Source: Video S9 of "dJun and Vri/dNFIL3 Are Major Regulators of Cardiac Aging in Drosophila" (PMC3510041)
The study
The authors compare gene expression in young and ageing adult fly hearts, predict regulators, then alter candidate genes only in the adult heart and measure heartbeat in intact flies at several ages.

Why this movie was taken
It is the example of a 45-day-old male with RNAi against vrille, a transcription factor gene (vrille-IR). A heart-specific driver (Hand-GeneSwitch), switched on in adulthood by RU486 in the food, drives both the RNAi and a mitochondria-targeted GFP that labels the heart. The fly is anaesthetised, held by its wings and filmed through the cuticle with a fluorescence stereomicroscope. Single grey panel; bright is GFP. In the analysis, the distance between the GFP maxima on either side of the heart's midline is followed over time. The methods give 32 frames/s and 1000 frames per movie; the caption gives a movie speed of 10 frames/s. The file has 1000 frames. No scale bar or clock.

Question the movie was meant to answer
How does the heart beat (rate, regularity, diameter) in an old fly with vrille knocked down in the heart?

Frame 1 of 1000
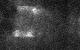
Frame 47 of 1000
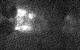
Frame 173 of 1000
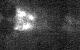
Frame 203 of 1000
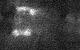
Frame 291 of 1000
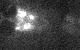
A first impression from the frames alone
Clock-like alternation of two beat modes with a change of leading end. The notes place entries to the four-frame mode near 203, 427, 667 and 901, spaced about 224, 240 and 234 frames, and each episode lasts roughly 70 to 75 frames. The narrower end is far ahead in these episodes (257, 913), while in the five-frame mode the ends move nearly together. Periodic heartbeat reversal is known in intact wild-type flies. What deserves a second look is that an old, vrille-RNAi heart keeps such an even switching interval and duty cycle, as if a slow timer sits above the beat. A single mean rate or arrhythmia index would mix the two modes.

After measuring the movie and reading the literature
An old fly's heart switches gear every 7 seconds
In this one movie of a 45-day-old fly with vrille knocked down, the heart switched between a slower and a faster beat about every 7 seconds with striking evenness; this is probably ordinary heartbeat reversal, but the movie is sampled too slowly to show whether the direction changes.

First, what failed. The claimed change of leading end is not shown. The fast beat falls at almost exactly two images per beat, so its direction cannot be read, and the alias-free fillings lean the other way: 5 of 6 left-first after drift correction, as in the slow state (29 of 34), and 3 of 6 without correction. Nor does the alternation repeat: 0 of 5 other movies shows it cleanly, and there is no second vrille-IR movie.

What is seen, in one fly: the heart has two gears. It beats at about 6.3 Hz for about 5 s, then at 7-8 Hz or more for about 2.3 s, and repeats. Four complete fast episodes last 36-38 images and four slow ones 76-83; three onset and four offset intervals vary by 2-3% (on bounds read from traces; an automatic threshold agrees within a few images). The seconds rest on matching Video S8 by eye to the paper's 10 s strip.

In 5 of 5 fast episodes the chamber shifts about 2 pixels rightward, and the left tip pulses less. These signals do not depend on beat sampling, so the alternation is not an alias. In the slow gear the wide left end leads by 12-18 degrees. In the fast gear the ends are about twice as far out of step, probably what the first reader saw. Chamber diameter hardly changes.

Periodic heartbeat reversal remains the likeliest cause (about 65%) but is inferred. Intact flies alternate anterograde and retrograde epochs; mosquitoes split time about two to one with a slightly faster retrograde beat, like the 69/31 split here. The main rival (about 25%) is a body-wall or pressure rhythm without reversal.

Nothing ties the evenness to vrille or age. The young control S1 also lacks it, and the old controls pause too much to score. The paper's own vrille-IR strip in Figure 3A shows no obvious alternation. Figure S2B, without vrille RNAi, shows a similar-looking pattern by eye, but at one rate and under visible light. The authors report mean period and arrhythmia, and keyword passages do not mention direction.

What is left is modest: in this movie a mean period mixes two rates at least 15-25% apart. Faster recording over several segments, in vrille-IR and control flies, would settle direction and regularity.

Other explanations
1. Same wave direction in both states, with a rhythmic abdominal contraction or pressure pulse that moves the heart and raises its rate: about 25%. For: axial shift in 5 of 5 fast episodes; 5 of 6 fillings keep left first after drift correction. Against: mismatch doubles and slow fillings sit near the switches, as a change of pacemaker would give; raw columns are neutral.
2. Frame-sampling artefact for the alternation as a whole: about 5%. Against: axial position and end brightness switch too and do not depend on beat frequency. Aliasing probably does explain the low-amplitude stretches within fast episodes (226-236, 348-352, 453-463) and the unreadable direction.
3. Focus or stage drift: about 2%. A slow position drift of about 1 px across the movie exists, but it would not change beat frequency or recur evenly.
4. A slow timer specific to vrille-IR: about 3%. No second fly, no scorable old control; a similar-looking pattern in Figure S2B without vrille-IR.

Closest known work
Nearest opened: PMC5362267 (eLife 2017; passages read). Same: alternating anterograde and retrograde epochs in intact flies, shown in a 10-day female; hearts also studied to 50 days. Differs: unanaesthetised, no vrille RNAi; the passages I read give no regularity of switching. Left as new: only the measured evenness (CV 2-3%, about four cycles) in one anaesthetised 45-day vrille-IR male.
PMC3713048 (PLoS One 2013; passages read): mosquito epochs and rates by direction; FlyNap lowers reversal frequency and raises retrograde time. Same: roughly two-thirds/one-third split, retrograde slightly faster. Differs: mosquito, about 2 Hz; reversal frequency is called the most variable parameter, unlike here; FlyNap was used in our source study.
PMC2944847 (mosquito; abstract only): alternating directions and periodic ventral abdominal contractions.
PMC8623483: opened for the terms, no match. Wasserthal 2007 and Dulcis & Levine 2005 were seen only as citations in PMC5362267, not opened.

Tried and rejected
Cross-spectral phase in fast episodes: mostly forced to 0 or 180 degrees near Nyquist; the one episode off Nyquist gave right ahead by 7-30 degrees if the rate is below Nyquist, the opposite sign if above. Monotone fillings as an alias-free direction test: 6 in the fast state, result depends on drift correction and columns. Left-width against right-width loops: wider in the fast state, sense unreadable. Slow-component search in five other movies: no match, while the same measure finds it in S9. First fitting script failed with a syntax error, replaced by a check. Searches for open copies of Wasserthal and of Dulcis & Levine found none.

